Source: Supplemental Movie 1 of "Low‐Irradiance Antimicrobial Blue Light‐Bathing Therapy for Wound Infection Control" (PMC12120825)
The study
The authors expose bacteria to long, continuous, low-irradiance blue light (about 410 nm), in culture and in rat skin wounds, and test its effects on the bacteria and its safety for the tissue.

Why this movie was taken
To follow methicillin-resistant Staphylococcus aureus (MRSA USA300) in culture during illumination, without added drug. Cells are in 5x-diluted brain heart infusion medium in a 96-well plate at 37 °C, imaged on a laser-scanning confocal microscope with a 20x objective. Images are greyscale; no fluorescent marker is mentioned. Four panels, left to right: 0 (unilluminated control), 1.4, 2.8 and 7.0 mW/cm2. Printed clock runs from 0.00 to 5.00 h, in 21 frames. Scale bar 20 µm. The two middle panels are black in the last frame; the paper does not say why.

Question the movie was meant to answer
How do the number and arrangement of the bacteria change over time at each irradiance, if at all?

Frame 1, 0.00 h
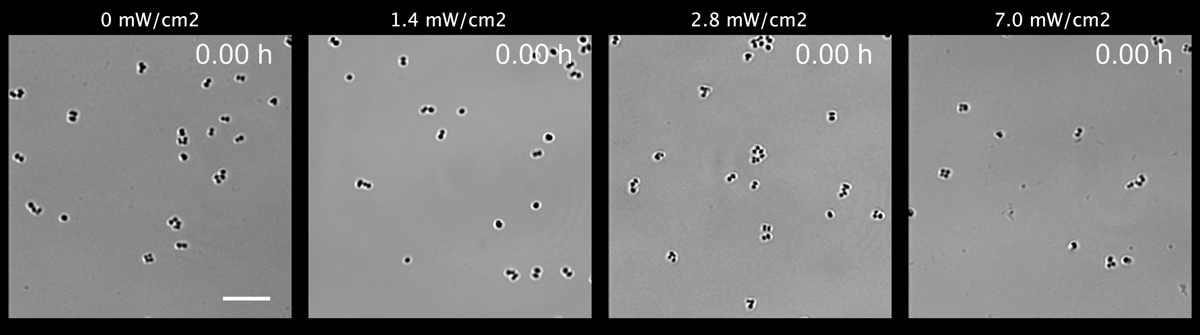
Each panel is a sparse starting population of MRSA, cocci about a micrometre across, mostly in pairs and small groups, that have settled in dilute, warm growth medium. *S. aureus* is known to divide by building a septum across the cell, then splitting it with wall hydrolases. Each septum forms perpendicular to the one before (PMC7427965) and daughters often stay attached, so one founder normally grows into an irregular, grape-like cluster. Growth here should therefore appear as small groups becoming microcolonies.

The experiment asks how much continuous blue light this cycle tolerates. In other work, light near 410 nm excites the bacterium's own porphyrins, chiefly coproporphyrin (PMC10101057), which pass energy to oxygen and generate reactive oxygen species. Catalase and other defences, including the carotenoid staphyloxanthin, counter them, but 410-420 nm light also inactivates catalase in MRSA (PMC9220836). The outcome should depend on whether damage outpaces detoxification and repair.

At 0 h pairs and small groups outnumber clear singles in most fields, and the largest group, at the field edge at 2.8 mW/cm2, holds about ten cells. In the close-up, some pairs have flattened facing sides, as expected of sister cells just after septation, and one loose group holds about seven cells. These cells were probably dividing recently, but refractive contrast alone cannot establish viability. The 7.0 mW/cm2 field starts with fewer groups than the control, so each panel is best judged against its own start.

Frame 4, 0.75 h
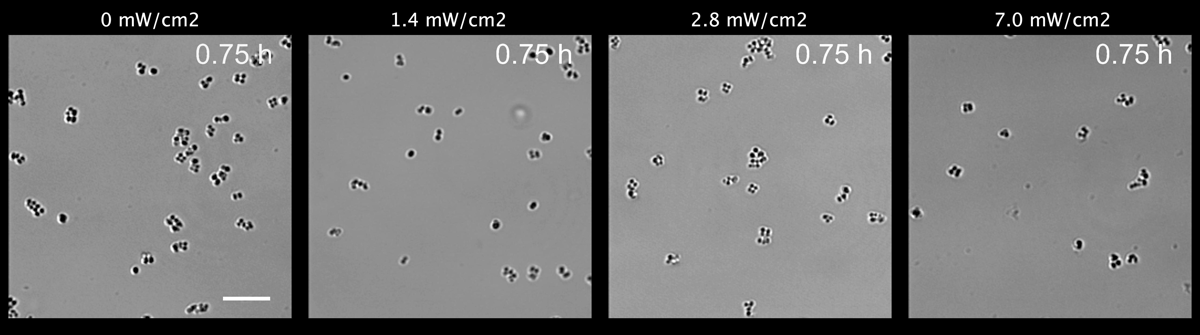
MRSA is still dividing in the dark and finishing at least some divisions under light, so 45 minutes of exposure has not stopped the cell cycle outright. In the control, several pairs have become tetrads or small clumps, and one compact foursome now holds about six or more cells, its daughters staying attached. At 1.4 mW/cm2 a single coccus has become two-lobed and a pair is resolving into about four cells. At 2.8 mW/cm2 some twos and threes have become fours, and a few groups at 7.0 mW/cm2 have also gained cells.

Gains look smaller in the lit fields, and a tetrad at 7.0 mW/cm2 is still a tetrad. Cells already building septa when illumination began could be completing that round while oxidative damage accumulates; the delivered dose at 7.0 mW/cm2 is only about 19 J/cm2. Normal lag is an alternative.

Cells also arrive from suspension, in the control and under light, so growth within tracked groups is better evidence of division than total counts.

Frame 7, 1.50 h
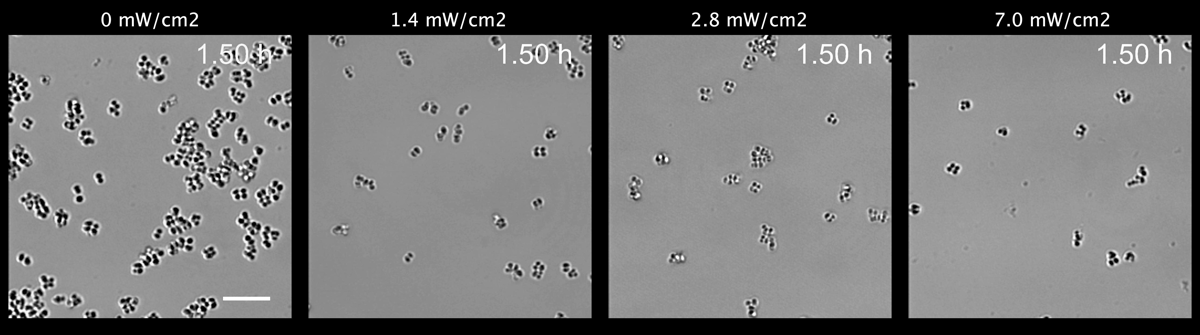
Unlit MRSA has moved into rapid proliferation, while light is holding the other populations back. In the control, small clumps have grown by repeated division into irregular clusters, some now touching their neighbours. Newly settled cells add to the crowding, so the rise in cover is not all local division.

At 1.4 mW/cm2 division continues slowly: a pair has become a tetrad and one apparent single coccus now shows several lobes. At 2.8 mW/cm2 the largest clump and one smaller group gain a few cells, but most groups barely change. At 7.0 mW/cm2 the tetrad and the bent group stay essentially constant. One group there resolves into three or four cells by about 1 h, through a late division or by turning, then stops.

The control's growth makes ordinary lag a weaker explanation. Oxidative damage has probably slowed growth or septation, with the strongest block at 7.0 mW/cm2 (about 38 J/cm2 so far). The stalled cells keep their outlines without obvious lysis, so arrest and death cannot yet be separated.

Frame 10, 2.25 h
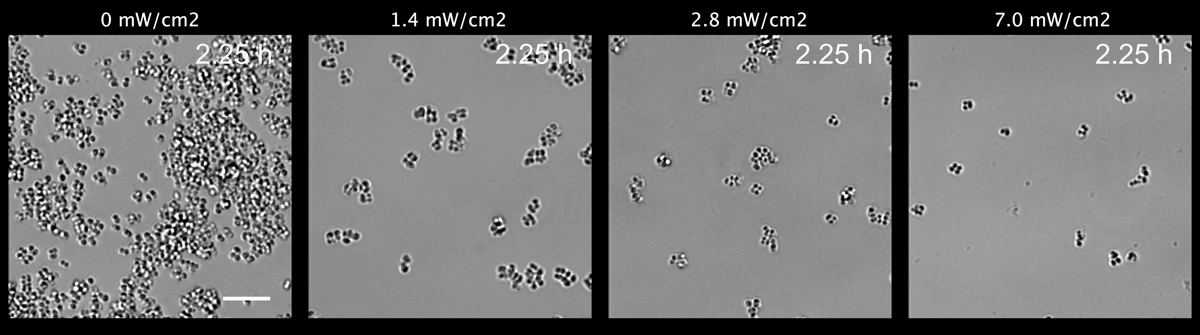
Light at 1.4 mW/cm2 now slows MRSA without stopping it, whereas 2.8 mW/cm2 has brought most groups almost to a halt. At 1.4 mW/cm2 most groups gain cells, and faster than before: a small pair becomes about three cells, another becomes a group of four or more, and neighbouring clumps grow until they touch. The summed outline of separate resident groups roughly doubles in about 40 minutes here, against about an hour and a half up to 1.50 h. This pickup suggests that catalase and repair can keep pace with the oxidants made at this irradiance, perhaps after the defences are induced; a light-prolonged lag would look similar.

At 2.8 mW/cm2 interior clusters persist with little or no gain, but the large clump at the upper field edge and the small group next to it add a few cells in place, so some cells there still complete divisions. At 7.0 mW/cm2 the tetrads, pairs and bent group remain fixed in number and outline, still without visible lysis.

Unlit clusters merge into dense mats, with overlapping, differently focused cells suggesting stacking. Division and settling both probably contribute, and nutrients evidently still support growth there.

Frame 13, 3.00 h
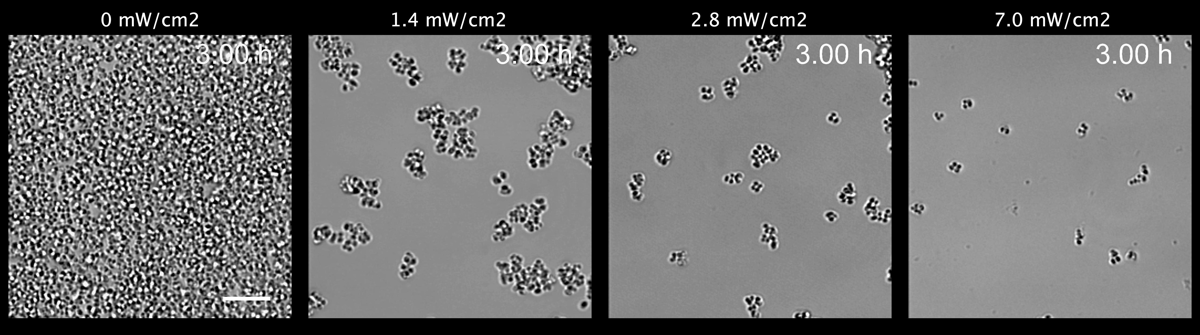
The unlit MRSA population now covers the surface. Over the first half hour, singles and pairs appear throughout the gaps between mats, and by 2.75 h the separate clusters are lost in a nearly even layer. That is too fast and too scattered for local division alone, so cells multiplying in suspension are probably settling, perhaps with clusters loosening and spreading.

At 1.4 mW/cm2 the cells keep dividing: a pair has become four or five, and several clumps have enlarged and fused. A few groups there are arrivals, including one that goes from one or two cells to about four in 15 minutes.

At 2.8 mW/cm2 only a few groups, mainly near the field edge, gain cells, perhaps partly by settling. At 7.0 mW/cm2 a small group arrives but the residents stay fixed.

The 1.4 mW/cm2 cells have now received about 15 J/cm2, the dose at which 2.8 mW/cm2 cells had largely stalled. Damage rate relative to detoxification and repair may therefore matter more than total dose.

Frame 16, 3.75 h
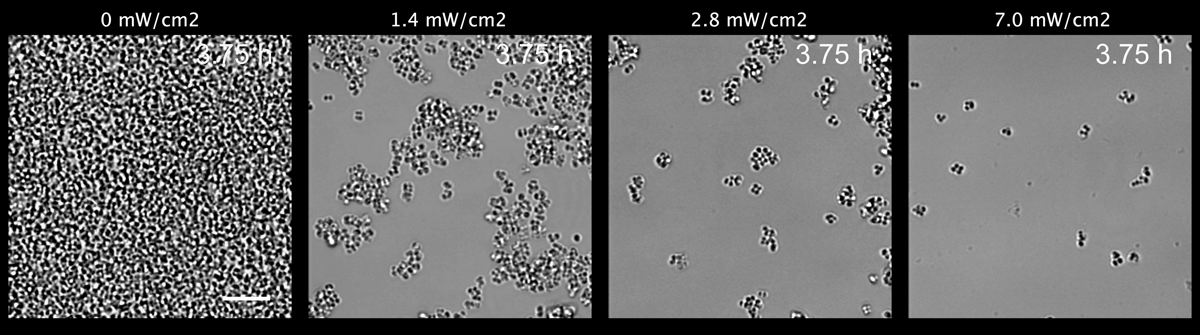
MRSA at 1.4 mW/cm2 is now proliferating vigorously, repeating with a delay of very roughly two hours the control's path from clusters to mats. A resident group of about five cells becomes roughly eight to ten, and neighbouring clusters fuse. From 3.25 h, and especially by 3.50 h, singles and pairs appear in the gaps, probably shed or grown in suspension. Sustained division after about 19 J/cm2 fits defences that keep pace with oxidants. Crowding may also help, through shared catalase activity or shading, but this is a guess.

At 2.8 mW/cm2 most interior residents still gain little, but two clumps near the upper field edge enlarge in place, a few cells at a time, until they nearly touch. Their stepwise growth is best explained by local division, while a foursome beside them stays a foursome. One sizeable mass at another edge appears within 15 minutes, and a ready-made cluster arrives by 3.75 h, so settling or spread from outside the field adds to the gain. At 7.0 mW/cm2 residents remain fixed, without obvious lysis, after about 95 J/cm2.

Unlit cells fill the remaining gaps by 3.25 h, after which overlap hides any further division.

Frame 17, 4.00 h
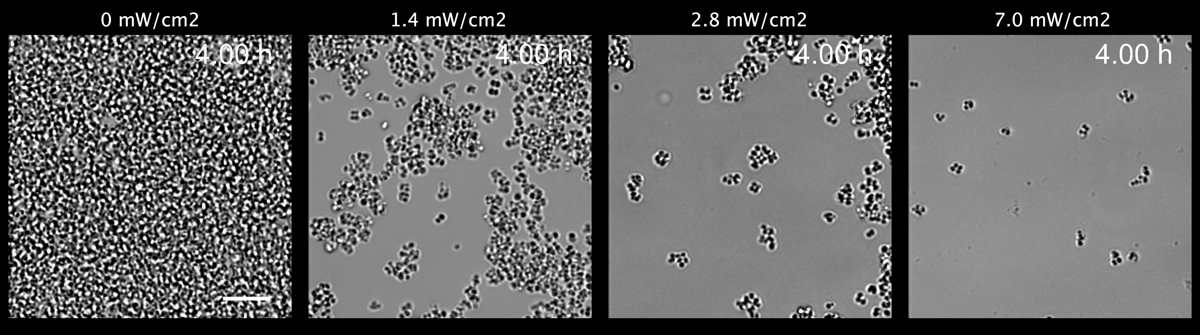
MRSA at 1.4 mW/cm2 is colonising the open surface faster than its clusters alone could spread. In 15 minutes new singles, pairs and small groups appear across the gaps, while neighbouring clumps join and the largest mats thicken. *S. aureus* has no flagella, so these scattered cells probably settled from a suspension that is itself multiplying, or were shed by clusters. Either way, the cells still tolerate about 20 J/cm2 delivered slowly.

At 2.8 mW/cm2 the split between edge and interior sharpens. Along one edge, bacterial cover rises from about a third to over half in 15 minutes as the mat expands and small groups appear beside it, which is too fast for division alone. The clump next to the unchanged foursome, which began as a single pair, adds more cells in place and now holds well over a dozen, so its cells have evidently kept dividing after about 40 J/cm2. Most interior residents scarcely change, so cells under the same nominal light differ sharply in fate.

At 7.0 mW/cm2 residents remain arrested and intact after about 101 J/cm2. The unlit layer changes only in texture, probably through stacking, shifting cells or focus, so its division can no longer be read.

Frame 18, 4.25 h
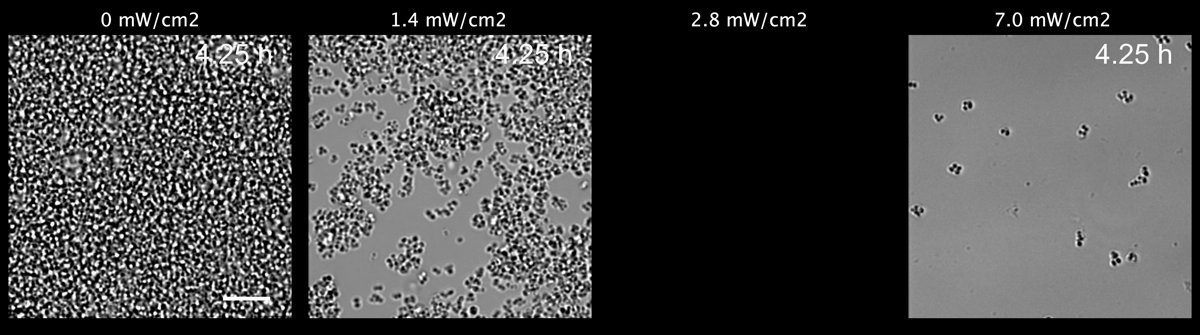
At 1.4 mW/cm2 MRSA is closing in on confluence, still multiplying after about 21 J/cm2. Mats merge and thicken, a separate lower clump appears to gain a few cells, and many new singles, pairs and small groups occupy the gaps. That scatter again points to settling or shedding from a growing population as well as local division. The open surface is shrinking as it did in the control about two hours earlier, so this irradiance has delayed colonisation rather than prevented it.

At 7.0 mW/cm2 the resident pairs, tetrads and bent group keep their number and outline after about 107 J/cm2, and no new group joins them. Persistent arrest without lysis still does not tell dead cells from dormant ones.

The 2.8 mW/cm2 panel is blank, a loss of image rather than of bacteria, so its last evidence is a mostly stalled interior beside expanding edge clumps at 4.00 h, after about 40 J/cm2. The unlit layer remains confluent.

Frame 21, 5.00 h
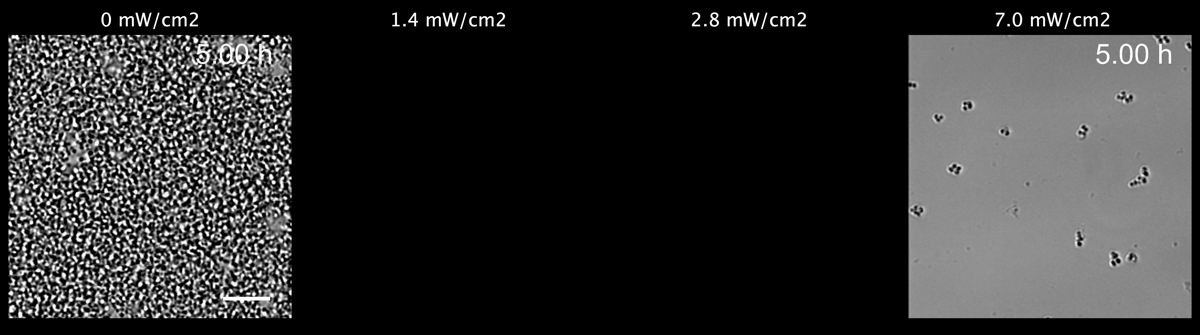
MRSA at 1.4 mW/cm2 is still filling the surface at its last view, 4.50 h, after about 23 J/cm2. Over those 15 minutes, mats thicken and new singles, pairs and small groups enter the gaps. A short string of cells rearranges and a lower clump gains a few neighbours, while a nearby pair stays a pair. Settling or shedding therefore probably explains much of this rapid gain, on top of division. Both middle panels are blank by 4.75 h, so whether this population reaches confluence is not shown.

At 7.0 mW/cm2, residents keep their number and outline to 5.00 h, after about 126 J/cm2, with no regrowth or obvious lysis. They had received 23 J/cm2 before 1 h and largely stopped, which fits oxidants outpacing detoxification and repair. Blue light thus delays colonisation at 1.4, stalls most but not all groups at 2.8 and arrests residents at 7.0 mW/cm2. Whether the arrested cells are dead would need a regrowth test.

The unlit layer stays confluent, with only texture changing.

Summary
MRSA cocci divide by septation, and attached daughters build clusters. Unlit cells formed small clumps by 0.75 h, irregular clusters by 1.50 h and a nearly even surface layer by 2.75-3.00 h, with settling from a multiplying suspension probably adding to local division.

In other work, blue light excites bacterial porphyrins, which generate reactive oxygen species that catalase and repair must counter, and it also inactivates catalase itself (PMC9220836). That balance probably explains the graded response here. This movie does not test it, but the companion movies fit: with the scavenger DMTU, MRSA kept growing at 2.8 and, more slowly, at 7.0 mW/cm2, while catalase-deficient cells at 1.4 mW/cm2 grew early and then largely stalled by about 3 h. At 1.4 mW/cm2 the cells here divided slowly, sped up from about 1.5 h, and formed merging mats from 3.00 h to their last view at 4.50 h. At 2.8 mW/cm2 most interior groups completed few divisions and had nearly stalled by 2.25 h, while clumps near the edges enlarged up to the last view at 4.00 h, some by growth in place. At 7.0 mW/cm2 residents largely stopped by about 1 h and kept their number and outline to 5.00 h, without obvious lysis.

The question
Partly answered. Cell number and clustering rise over time in the dark, rise after a delay at 1.4, rise little away from the edges at 2.8, and stay almost constant at 7.0 mW/cm2. The ranking is clear at 1.50 and 3.00 h; at 4.00 h the two middle populations diverge sharply, and 5.00 h confirms lasting arrest at 7.0 mW/cm2.

Final outcomes at 1.4 and 2.8 mW/cm2 are missing because those images are lost. Settling confounds counts, overlap hides division in the unlit layer after about 3 h, and each irradiance has one field with its own starting density. Arrest cannot be equated with killing.

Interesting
1. For growing cells, dose rate seems to matter more than total dose. Cells at 1.4 mW/cm2 proliferated after 15-23 J/cm2, whereas most at 2.8 and 7.0 mW/cm2 had stalled by similar doses. Growth may let cells replace catalase and dilute damage when oxidants form slowly; in bacteria on agar or in buffer, a given dose was instead more effective at lower irradiance (PMC11111507). Moderately sure, since exposure times differ; test matched doses at several irradiances in growing and starved cells, with ROS and catalase reporters.

2. At 2.8 mW/cm2 a pair near the upper edge grew in place to well over a dozen cells by 4.00 h, while a neighbouring foursome and most interior groups barely changed. Arrivals add to the edge mats but do not readily explain this clump. Cells may differ in defence, neighbours might protect them, or light might be uneven. The contrast is clear, its cause unknown; map the irradiance, image wider fields, and vary cell density with suspended cells washed away.

3. Residents at 7.0 mW/cm2 remained as intact-looking pairs and tetrads through about 126 J/cm2. They could be dead without lysis, or dormant and able to recover. The arrest is clear, the cells' fate unknown; follow single cells after the light is switched off, with viability dyes, labelled cell-wall synthesis and colony counts.

